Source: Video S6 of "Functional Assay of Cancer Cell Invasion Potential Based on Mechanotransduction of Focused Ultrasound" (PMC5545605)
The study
The authors apply low-intensity focused ultrasound, a non-contact mechanical stimulus, to cultured human prostate and bladder cancer lines that differ in invasiveness, and image calcium in many cells at once.

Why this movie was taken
It shows T24/83 bladder cancer cells, a highly invasive line, tested alongside a weakly invasive bladder line filmed separately. Cells in a dish are loaded with the calcium dye Fluo-4 AM (greyscale, brighter when intracellular calcium rises). Single panel, widefield epifluorescence, 4× magnification. The transducer is 38 MHz, with a focus about 150 µm across. A red asterisk marks the centre of the focus and is displayed only while ultrasound is on. Each experiment was recorded for 300 s at 1 Hz, with ultrasound from 50 to 200 s; playback is 60× real time, so movie frames are probably about 2 s apart. No clock or scale bar is visible in the two frames seen.

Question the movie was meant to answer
Does calcium fluorescence in these cells change during or after ultrasound, and if so, when, where and in how many cells?

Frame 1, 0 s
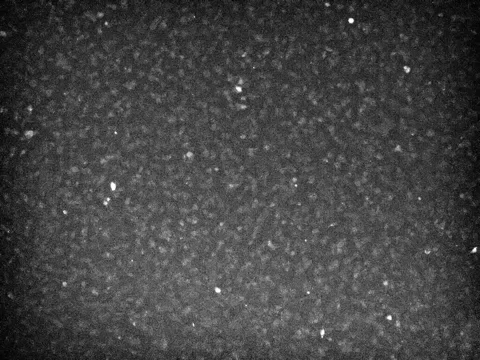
These bladder cancer cells, probably the invasive T24/83 line, form a near-confluent sheet at rest, before any ultrasound. A resting cell holds cytosolic calcium near 100 nM, roughly ten-thousandfold below the medium, because plasma-membrane and ER pumps keep expelling or storing it. Opening a membrane channel, or releasing ER stores through IP3 receptors, therefore raises calcium within seconds, and Fluo-4 brightens as it binds the ion. In other cells, membrane stretch can open channels such as Piezo1 or TRP family members, and a stimulated cell can recruit neighbours by releasing ATP or through gap junctions. The experiment asks whether focused ultrasound pushes these cells into such a response, and whether it stays within the roughly 150 µm focus or spreads beyond it.

Nearly all the cells now glow only faintly above background, as expected for low resting calcium, and no asterisk marks a focus. A few scattered cells or cell-sized bodies are far brighter. They may be rounded, dying cells that have lost calcium control, cells that took up more dye, or cells caught in a spontaneous transient; one frame cannot separate these. Because Fluo-4 is a single-wavelength dye, each cell's later change in brightness will say more than its brightness now.

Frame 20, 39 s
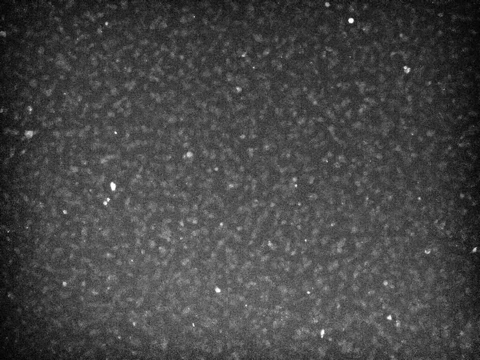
A few cells are signalling on their own while the sheet stays at rest: no asterisk has appeared, so these calcium rises owe nothing to ultrasound. One cell in the upper middle, bright at the start, loses about half its Fluo-4 signal within 22 s and then levels off, still brighter than its neighbours. The small group of dimmer cells around it recovers sooner: each has lost roughly half its signal by 6 to 8 s and is near baseline by 14 to 18 s. Toward the lower right, a cell beside a steadily bright body lights up by 6 s, stays high to about 16 s and is back near baseline by 28 to 32 s. Two more cells toward the right edge, bright at first, fade slowly by 39 s.

A rise within seconds and a slower fall fits release from the ER or entry through channels, followed by clearance by SERCA and plasma-membrane pumps. The fading group may have shared a signal such as ATP, but its onset was not recorded. Most other bright bodies barely change, so they are more likely dying or dye-rich cells than cells in a transient. This sparse spontaneous activity is the baseline any ultrasound response must exceed.

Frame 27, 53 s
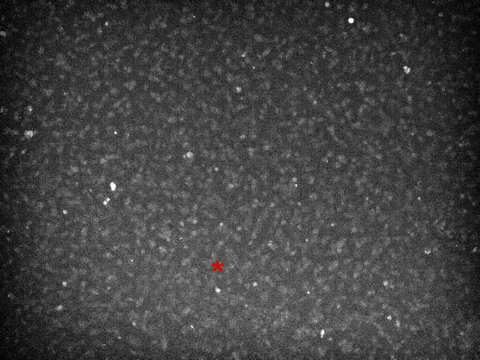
Ultrasound has now been on for only a few seconds, and the sheet as a whole has not responded: the asterisk appears by 49 s, yet the cells at and right around the focus keep their faint resting Fluo-4 signal. Cells and background dim together by about 5% across the whole field, which is probably optical rather than a fall in calcium. If stretch alone opened enough channels in every insonified cell, those cells should have brightened together almost at once, so any response here is either selective or needs longer to build.

Two single cells do raise their calcium. One, a few cell widths below and to one side of the focus, begins to rise at 49 to 51 s and is still climbing at 53 s. It could be an early responder, perhaps a cell with more mechanosensitive channels or one sensing ATP released nearby; a chance transient is also possible. The other, far off toward the lower left, is already bright by 47 s, just before the asterisk appears, and is slowly fading by 53 s. It is therefore spontaneous. More cells joining around the focus would favour an ultrasound effect.

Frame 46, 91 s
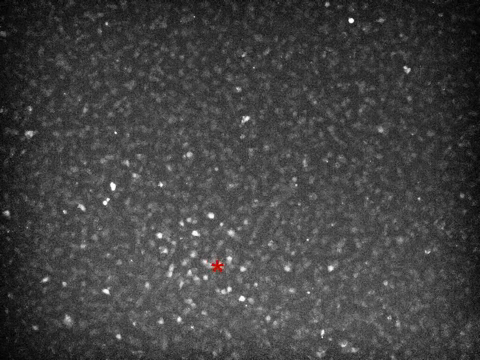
The cells around the focus have now mounted a calcium response, the first of them 22 to 30 s after ultrasound began. From 71 to 79 s a cell under the edge of the asterisk, two touching it and one just beside it brighten, with a few isolated cells far off. More join from 83 s, and by 91 s about 60 cells are bright, mostly around the focus and toward its upper left, with scattered responders well beyond. The early responder below the focus peaks near 60 s and remains high, longer than the transients seen before ultrasound, so it may have been the first true response. A very bright body just below the focus loses over half its signal instead; it was dimming before ultrasound, so it is probably a failing cell losing dye.

So slow a start argues against direct channel opening alone, although the focus does respond first. Insonified cells probably release a messenger such as ATP, which triggers IP3-driven ER release in cells outside the beam. In other work, T24 cells release ATP when stretched and respond mainly through P2Y receptors (PMC5867107), and in invasive PC-3 prostate cells an ATP-degrading enzyme or P2 blockers abolish the ultrasound response (PMC7325310). Many dim cells lie between bright ones, which fits a diffusing signal and cells of differing sensitivity better than a continuous relay. Gradual heating at the focus remains possible.

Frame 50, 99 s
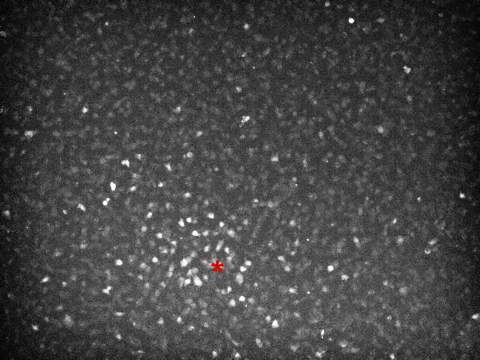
The calcium response is still gaining cells, both inside the responding area and far outside it. By 95 s a cluster just below and to the left of the focus brightens, and cells immediately above the focus join by 97 to 99 s, in gaps between cells that were already bright. Over the same seconds, isolated cells toward the upper left and near the right edge also light up. My earlier phrase "outward recruitment" was therefore too tidy: the area widens, but there is no clean front.

Neighbours responding seconds apart probably differ in receptor number or in how much IP3 they need before the ER releases calcium. A diffusing messenger such as ATP still fits, though some distant cells may be firing spontaneously. Direct heating at the focus would poorly explain the farthest ones. Most cells bright at 91 s remain bright, some slightly dimmer, so new responders add to the count faster than pumps return earlier ones to rest.

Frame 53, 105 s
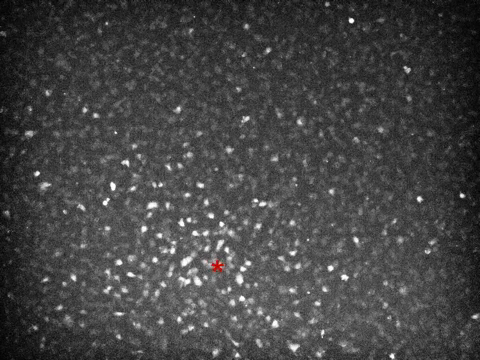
The calcium response is now growing mainly at its edges. Cells toward the upper left, below and lower left of the focus, and a few to the right, brighten by 103 s, while few new cells join right beside it. This restores some support for outward spread, though responders are still interspersed with dim cells. Many seem to switch on together at 103 s, but video compression may exaggerate that synchrony.

More distant cells also fire, near the left edge, across the upper field and far to the right. Passive diffusion of ATP typically covers only a few hundred micrometres in the 55 s since ultrasound began, so it probably cannot reach them from the focus. Responding cells may release more ATP, or acoustic streaming may carry it; some could be spontaneous, but so many appearing at once exceeds the pre-stimulus activity.

Most earlier responders stay bright, while a few below the focus and farther out dim, consistent with SERCA and plasma-membrane pumps clearing calcium cell by cell.

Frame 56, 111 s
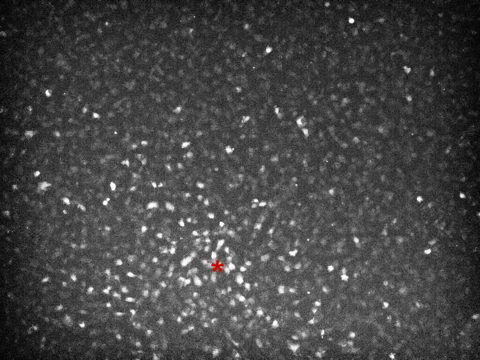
The calcium response is still growing mainly away from the focus, but a few late cells now fill in at its centre. Cells touching the focus, just right of and above it, brighten from 107 to 109 s and one just below follows by 111 s. They are latecomers: other cells touching the focus were among the very first to respond, at 77 to 79 s, so exposure alone does not set the timing. Neighbours under similar force, and probably similar warmth, differ by about 30 s, which fits cell-to-cell differences in receptors, IP3 threshold or ER filling better than a simple trigger by heat or pressure.

More cells below and to the right of the focus join, as do scattered cells across the upper field, including one beside an already active cell, which could reflect local relay or chance. About nine in ten of the new rises lie more than six cell widths from the focus. Several earlier responders toward the upper left fade while most near the focus stay bright, and cells rising outnumber cells falling by about three to one, so recruitment still outpaces recovery. Sustained signals near the focus fit continued stimulation or calcium entry, which Fluo-4 cannot separate.

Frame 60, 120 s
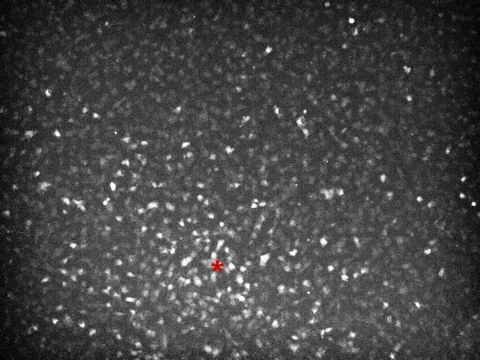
The calcium response now gains most of its new cells away from the focus, while its core holds a plateau with slight dimming. To the right, a cell a few widths from the focus climbs gradually from 111 to 118 s, and another farther out turns bright by 118 s. Scattered cells near the left and right edges also join. Recovery is visible in several responders toward the upper left, but recruitment still leads.

The clearest new event is a tight group to the upper right, well outside the beam. One of its cells is already bright at 111 s; the cells touching it on one side follow by 116 s, and a neighbour on the other side by 118 to 120 s. Such spread from a single first cell makes independent spontaneous firing less likely there and suggests local signalling, either ATP released by that cell or IP3 passing through gap junctions. The group resembles the one that faded before ultrasound, however, so a spontaneous local burst remains possible. The dim cells between it and the focus again argue against an unbroken wave.

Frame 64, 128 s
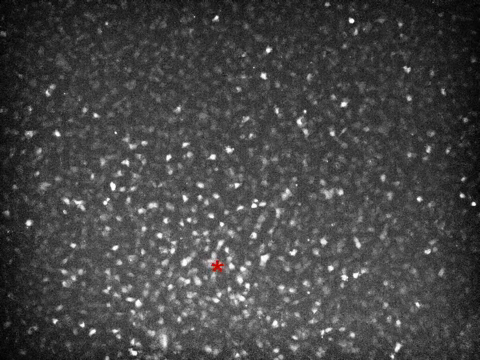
The calcium response keeps turning over: new cells switch on around a slowly dimming core and at remote sites, while about as many others recover. By 124 s single cells brighten above, upper right and lower left of the focus, and another lights up near the left edge. Farther up the sheet, several isolated cells follow from 126 to 128 s. To the upper right of the focus, a cell climbs gradually from 124 to 128 s, more like a slow build-up of IP3 or calcium entry than an abrupt store release.

Most core cells stay bright, though the elongated one just above the focus fades a little, probably as pumps or receptor desensitisation begin to outweigh release. The tight upper-right group remains lit, and one cell just above it only starts to rise by 128 s, about 10 s after the group lit up; any relay there is slow and selective. The late remote responders are mostly solitary, so spontaneous firing, or a weak, widespread messenger reaching only the most sensitive cells, could explain them.

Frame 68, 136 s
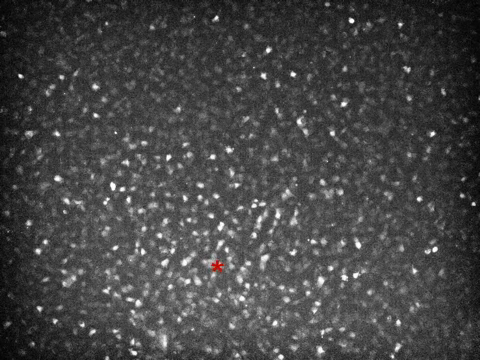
The calcium response is active in a row of elongated, roughly parallel cells to the upper right of the focus, but their order is not a clean sweep. Parts of the two nearer the focus first lit at 105 to 109 s and have since partly faded; other stretches brighten from 122 to 126 s, more by 132 s. By 134 to 136 s the upper end of the nearest and the one on the far side rise together. Such staggered firing among neighbours is compatible with IP3 passing through gap junctions or ATP reaching successive cells, yet the simultaneous last rises suit a shared signal acting on cells, or cell parts, of differing sensitivity just as well. Farther to the upper right, a cell above the tight group becomes bright by 130 s, a simpler hint of local relay.

Elsewhere turnover continues. One cell above the focus and another to its right become bright by 134 s, as do scattered solitary cells far toward the upper left, left edge and upper field. Meanwhile a cluster just below and to the right of the focus dims, and so does part of the tight upper-right group. Falling cells now slightly outnumber rising ones while ultrasound remains on, perhaps through receptor desensitisation or partial store depletion.

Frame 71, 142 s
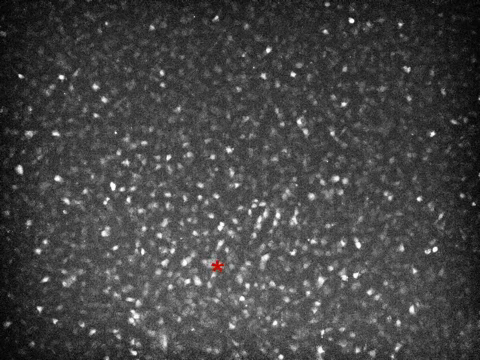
The calcium response reaches its widest extent, about 350 cells bright at once, and is now turning over mostly outside the core, where small clusters of neighbours join while cells nearer the focus recover. To the lower left, several touching cells rise from 138 s and are bright by 140 s. A pair farther up on that side, only faintly lit at 136 s, climbs unevenly, one cell ahead of the other. Neighbours rising together suggest a shared signal, such as ATP or IP3 passing through gap junctions, though the close pair could also be one dividing or folded cell.

To the upper right, three or so cells ringing the fading tight group brighten between 138 and 142 s, after the single neighbour that lit at 130 s. Slow recruitment around one early group makes local relay plausible there. Solitary cells near the left edge, in the upper left and far to the right also fire, which local relay from the focus explains poorly. Several cells below and to the right of the focus dim further, so clearance now exceeds supply there despite continuing ultrasound.

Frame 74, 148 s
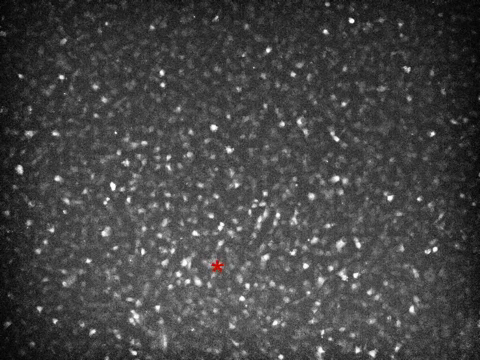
The calcium response has passed its peak, near the focus and now across the sheet as a whole, although ultrasound is still on and new cells still join. Cells losing signal outnumber cells gaining it by more than two to one. Several responders toward the upper left of the focus dim, as do the ends nearest the focus of the elongated, parallel cells I described at 136 s. Just beyond that group, a small cell brightens by 146 s, which weakly supports relay between neighbours.

The other new responders are mostly solitary. One to the right of the focus rises from 144 s and is bright by 146 s, as does another far above it, while cells farther right climb more gradually. In the upper right, one end of an elongated pair brightens by 146 s, probably a neighbour joining an already active cell.

Because cells still switch on while others fade, the stimulus or messenger probably persists, and recovery reflects each cell's own receptor desensitisation, store depletion or pumping. Bleaching is a poor explanation, since the resting background holds steady meanwhile.

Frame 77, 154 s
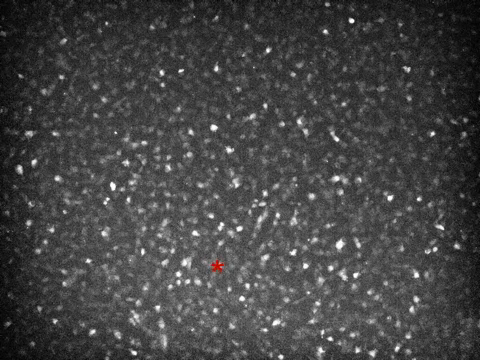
Recovery now outpaces recruitment around the focus, while much of the new calcium activity arises far from it, with ultrasound still on. Many responders toward the upper left of the focus fade further, as does the cluster to the lower left. Yet the core is not uniformly refractory: one cell above and to the right of the focus, only moderately lit at 148 s, becomes distinctly bright by 152 s, so some cells there can still raise their calcium.

Near the right edge, two cells turn bright by 152 s while a close pair nearby dims. Local ATP relay is possible, but the cells are not obviously touching, so gap-junction transfer has little support here. Two cells in the upper field and one near the left edge also rise by 152 to 154 s. Such staggered, scattered firing weakens the case for a single pulse of messenger expanding from the focus. It better fits cells with differing thresholds responding to a lingering weak signal, mixed with spontaneous transients.

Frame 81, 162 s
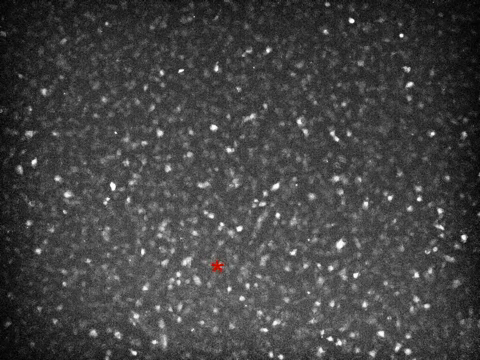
The calcium response keeps shifting away from the focus: core cells recover while new activity gathers in local groups farther out, with ultrasound still on. Near the right edge, one cell rises from 156 s and is very bright by 160 s. Over the same seconds, a cell beside an already active elongated one brightens gradually, and a third nearby climbs from 158 s. This grouping strengthens the case for local ATP relay there, which I treated cautiously at 154 s, although the uneven timing and dim cells between them argue against a continuous wave.

Closer in, a cell at the far end of the elongated, parallel group brightens from about 156 to 160 s while those cells fade, again consistent with a signal passed between neighbours. Solitary cells also fire in the upper right and on the left, possibly spontaneously. Around the focus, several cells to the left and right dim further, so clearance exceeds supply there; continued ultrasound is not enough to hold their calcium high.

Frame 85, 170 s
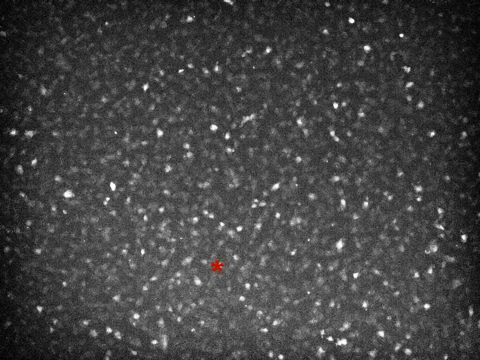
The calcium response is still turning over late in stimulation: more core cells return toward rest, while single cells, both near the focus and far from it, newly fire. The cluster to the lower left of the focus dims further, as do several cells to its right and much of the elongated, parallel group. Within that group, however, one stretch of the cell nearest the focus rises again, its third peak after those near 109 and 142 s. Repeated rises about 30 s apart fit cycles of IP3-driven ER release and refilling, and show that a recovered cell can fire again under continuing ultrasound. A cell just beside the focus also brightens by 166 s, and another to its upper left rises over the same seconds, so the core is not uniformly refractory; probably each cell reaches its own IP3 or calcium threshold at a different time.

Farther out, two cells above and to the right of the focus climb from 164 to 166 s, and isolated cells across the upper field and near the left edge are bright by 168 to 170 s. Their separation gives little support to gap-junction relay from the core. A weak, lingering messenger such as ATP, or spontaneous firing, fits better, and Fluo-4 alone cannot distinguish them.

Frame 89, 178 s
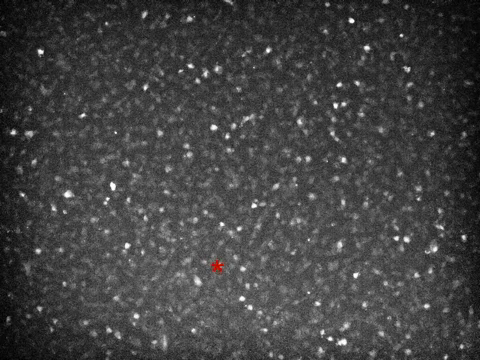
Late in stimulation, calcium activity increasingly arises as isolated cells or adjacent pairs, while earlier responders around the focus keep clearing. To the right of the focus, one cell climbs from about 174 s and its close neighbour is also bright by 176 s. Farther above, a cell next to a moderately active one brightens by 176 to 178 s, and the upper-field cluster gains members. These pairings fit local ATP or gap-junction relay, though neighbours with similar thresholds could also fire together.

Cells immediately right of and below the focus also brighten by 176 to 178 s, one beside an already active cell, again showing that the core is not uniformly refractory. Solitary cells in the far upper left light up too, possibly spontaneously. Meanwhile the elongated, parallel group and several bright cells to its right dim further, so SERCA and plasma-membrane pumps probably outpace supply there with ultrasound still on. Compression may sharpen the apparent synchrony at 176 s.

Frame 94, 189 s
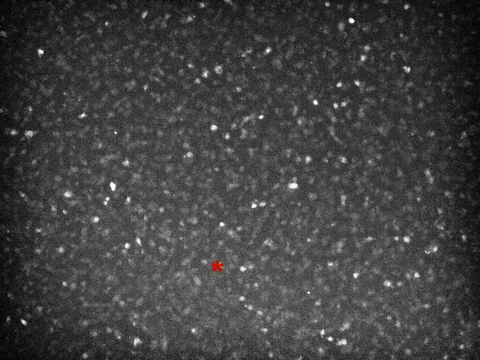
With ultrasound still on, calcium activity is declining across much of the sheet, and new responders only partly replace the cells that recover. Just below and to the left of the focus, a cell fades steadily and is nearly at rest by 189 s. Several cells above the focus and to its right also dim, although one immediately beside it stays bright. Such uneven recovery suggests pumps are winning cell by cell, probably helped by receptor desensitisation or store depletion; bleaching alone would not spare selected cells.

The strongest new response is a cell well above and to the right of the focus, faint at 182 s, bright by 184 s and brighter still at 186 s. That quick rise fits IP3-driven ER release, though channel entry is possible. In the upper field, a cell at the end of an already active elongated one lights up by 182 s, a possible case of local relay. Other cells firing in the upper field and on the left are mostly solitary, so spontaneous transients or a weak, lingering messenger explain them better than a travelling wave.

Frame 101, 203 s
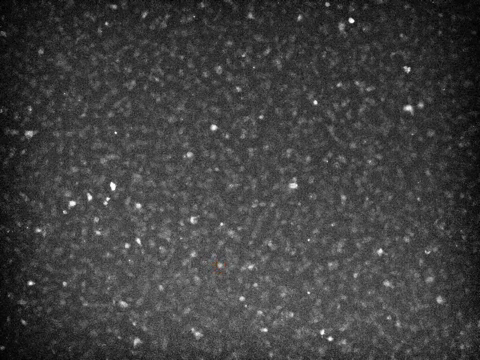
The calcium response was already subsiding before ultrasound stopped, and switching it off has caused no abrupt change so far. The asterisk is last present at 199 s and essentially gone by 201 s. Before that, cells to the right of the focus, the pair above it and several upper-field cells fade gradually, so pumping, with desensitisation or store depletion, probably drives recovery rather than stimulus removal.

Some cells still switch on just before the end. Left of the focus, one cell in a small group begins to rise by 195 s and is bright with a close neighbour by 199 s, which fits local ATP relay. A cell to the upper left of the focus, another to its right and one far to the upper right are also bright by 199 s, still during ultrasound, and stay bright at 203 s. They are not off-responses, and their persistence suggests that release or entry, once started, outlasts the stimulus by at least a few seconds.

With the asterisk gone, a moderately bright cell is exposed at the focus; its earlier history is unknown.

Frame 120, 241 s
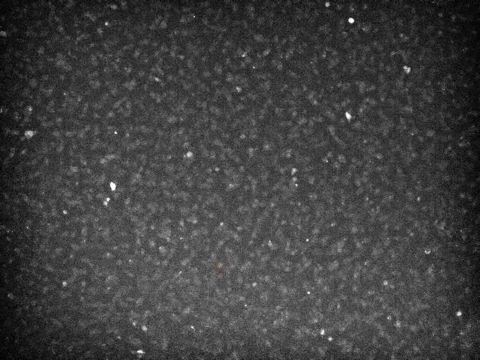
With ultrasound off, the sheet returns close to its resting calcium level, from about 90 bright cells at 203 s to fewer than ten at 241 s, and recruitment falls to a few isolated cells. The late responders left of the focus dim from 209 s and are nearly at rest by 223 s. The cell just below and right of the focus stays bright to 215 s, then fades by 223 s, while the focal cell declines more slowly, by 235 to 241 s. SERCA and plasma-membrane pumps probably now exceed supply almost everywhere. Most of the steadily bright bodies hardly dim, so bleaching is a poor explanation, and they remain likely dye-rich or dying cells; the exception, just below the focus, lost its signal early in stimulation.

A few cells still start after the stimulus: one beyond the steady body left of the focus peaks around 215 s and fades by 235 s, one far to the upper right is very bright by 223 s and stays so, and a small cell well above and to the right of the focus begins a slow climb at about 229 s. These sparse, distant transients resemble baseline activity, though lingering ATP is possible. New recruitment was already dwindling before ultrasound stopped, so how much its removal hastened recovery cannot be told from this movie.

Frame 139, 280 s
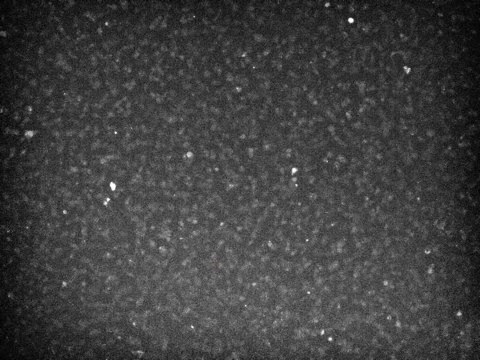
The sheet is back at rest about 80 s after ultrasound ended, with only rare, solitary calcium changes and no delayed second response around the focus. The far upper-right cell that I said stayed bright turns out to have had a long transient: its Fluo-4 signal falls by 247 s and is almost at baseline by 259 s. Cells in the upper left and near the lower edge also fade, consistent with continued clearance by SERCA and plasma-membrane pumps.

The small cell well above and to the right of the focus does the opposite: it climbs steadily through the interval, steeply to about 257 s and more slowly to 280 s, while the body touching it barely changes. A rise this slow and sustained, lasting some 50 s, could reflect calcium entry or a cell losing calcium control; lasting ultrasound damage is possible but unproven. Farther right, another cell brightens modestly by 268 s. This sparse activity resembles the pre-stimulus baseline, strengthening the link between widespread recruitment and the ultrasound period, though without a sham run that remains correlation.

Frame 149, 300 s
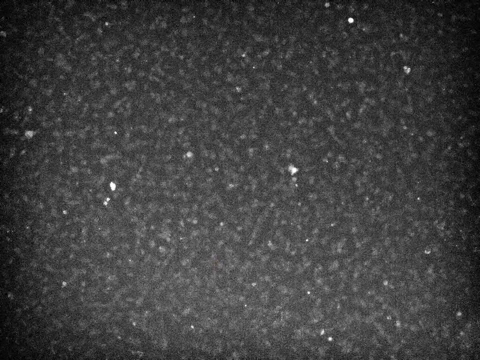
The sheet ends the recording near resting calcium, with no delayed second response around the former focus almost 100 s after ultrasound stopped. The one clear new event is above and to the right of the focus: a cell touching the small, now very bright cell I followed at 280 s brightens between 286 and 290 s and stays high to 300 s. A cell just on the other side of that small cell had its own transient near 189 s, so this little cluster has fired one member after another. A signal passed between them, such as ATP or IP3, could link the events, but the gaps of about 40 to 60 s are long for direct relay. A single cluster could equally be chance or a local patch of failing cells.

Toward the right edge, a modestly bright cell fades almost to baseline and another lower down dims, consistent with SERCA and plasma-membrane pumps clearing the last transients.

Overall, the first cells responded at the focus 22 to 30 s into ultrasound, widespread recruitment followed from about 35 s, reached far beyond the beam and was already waning before the stimulus ended. A relayed messenger fits best, but its identity remains untested here.

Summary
Cells hold cytosolic calcium low by pumping it out or into the ER, so Fluo-4 brightens when release or entry briefly exceeds clearance. Before ultrasound the sheet is quiet, with rare spontaneous transients. Ultrasound starts by 49 s, yet cells around the focus stay dim at first. The first cells, including some under or touching the focus, brighten from 71 to 79 s, and about 60 are bright by 91 s. Activity widens to about 350 cells bright at once near 142 s, by which time the core is already recovering; by 178 s most core cells have recovered while scattered distant cells fire. The response is waning before ultrasound stops near 200 s, and the sheet is close to rest by 241 s. The delay and reach fit insonified cells releasing a messenger, perhaps ATP, that triggers IP3-driven ER release in others. In other work, T24 cells release ATP when stretched and respond mainly through P2Y receptors (PMC5867107), and in PC-3 prostate cells ultrasound responses need extracellular ATP (PMC7325310). SERCA and plasma-membrane pumps probably restore rest, aided by receptor desensitisation or store depletion. None of these molecules was tested here.

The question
Yes, calcium fluorescence rises during ultrasound. The first cells respond at and beside the focus 22 to 30 s after onset, and widespread recruitment follows from about 35 s. Roughly 590 cells respond at some time, a little under half of the roughly 1,300 that can be resolved; both counts are approximate. About four in five cells within a dozen cell widths of the focus respond, falling to about one in four at the greatest distances. After ultrasound, activity falls to isolated transients (241 to 300 s), with no delayed second wave. The quiet baseline (0 to 39 s) supports an ultrasound effect, as does the companion movie of weakly invasive RT112/84 cells, where the same stimulus lights fewer than ten cells. Without a sham run on these cells, causation and mechanism remain unproven.

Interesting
First, activity shifts outward while the core recovers under continuing ultrasound (105, 142 and 178 s). Median onset moves from about 96 s near the focus to 123 s and then 136 s farther out, about one cell width every two seconds, but early and late responders overlap at every distance, so there is no sharp front. This could be a slow, regenerative ATP signal leaving desensitised cells behind. I am confident of the shift, less of the cause. Apyrase, P2 blockers, altered flow and a second pulse at varied intervals would test it in this line.

Second, timing is a mosaic: some cells touching the focus respond at 77 to 79 s, others not until 107 to 111 s, after many cells farther out. About one responder in ten rises more than once, like the stretch of an elongated cell that peaks near 109, 142 and 170 s. Sensitivity may differ with receptor number, ER store filling or cell-cycle stage. The mosaic is clear; its cause is a guess. Repeating the stimulus on the same cells, then applying ATP and staining for P2Y and Piezo1, would show whether timing is a stable property of each cell.

Third, a tight group to the upper right starts from one cell at 111 s, spreads to touching cells by 116 to 120 s and gains surrounding cells from 128 to 142 s, suggesting local relay. The elongated, parallel cells nearby brighten in a less orderly sequence. My confidence is low to moderate, since a few groups could be chance. Faster, higher-magnification imaging with gap-junction blockers or apyrase would separate the routes.

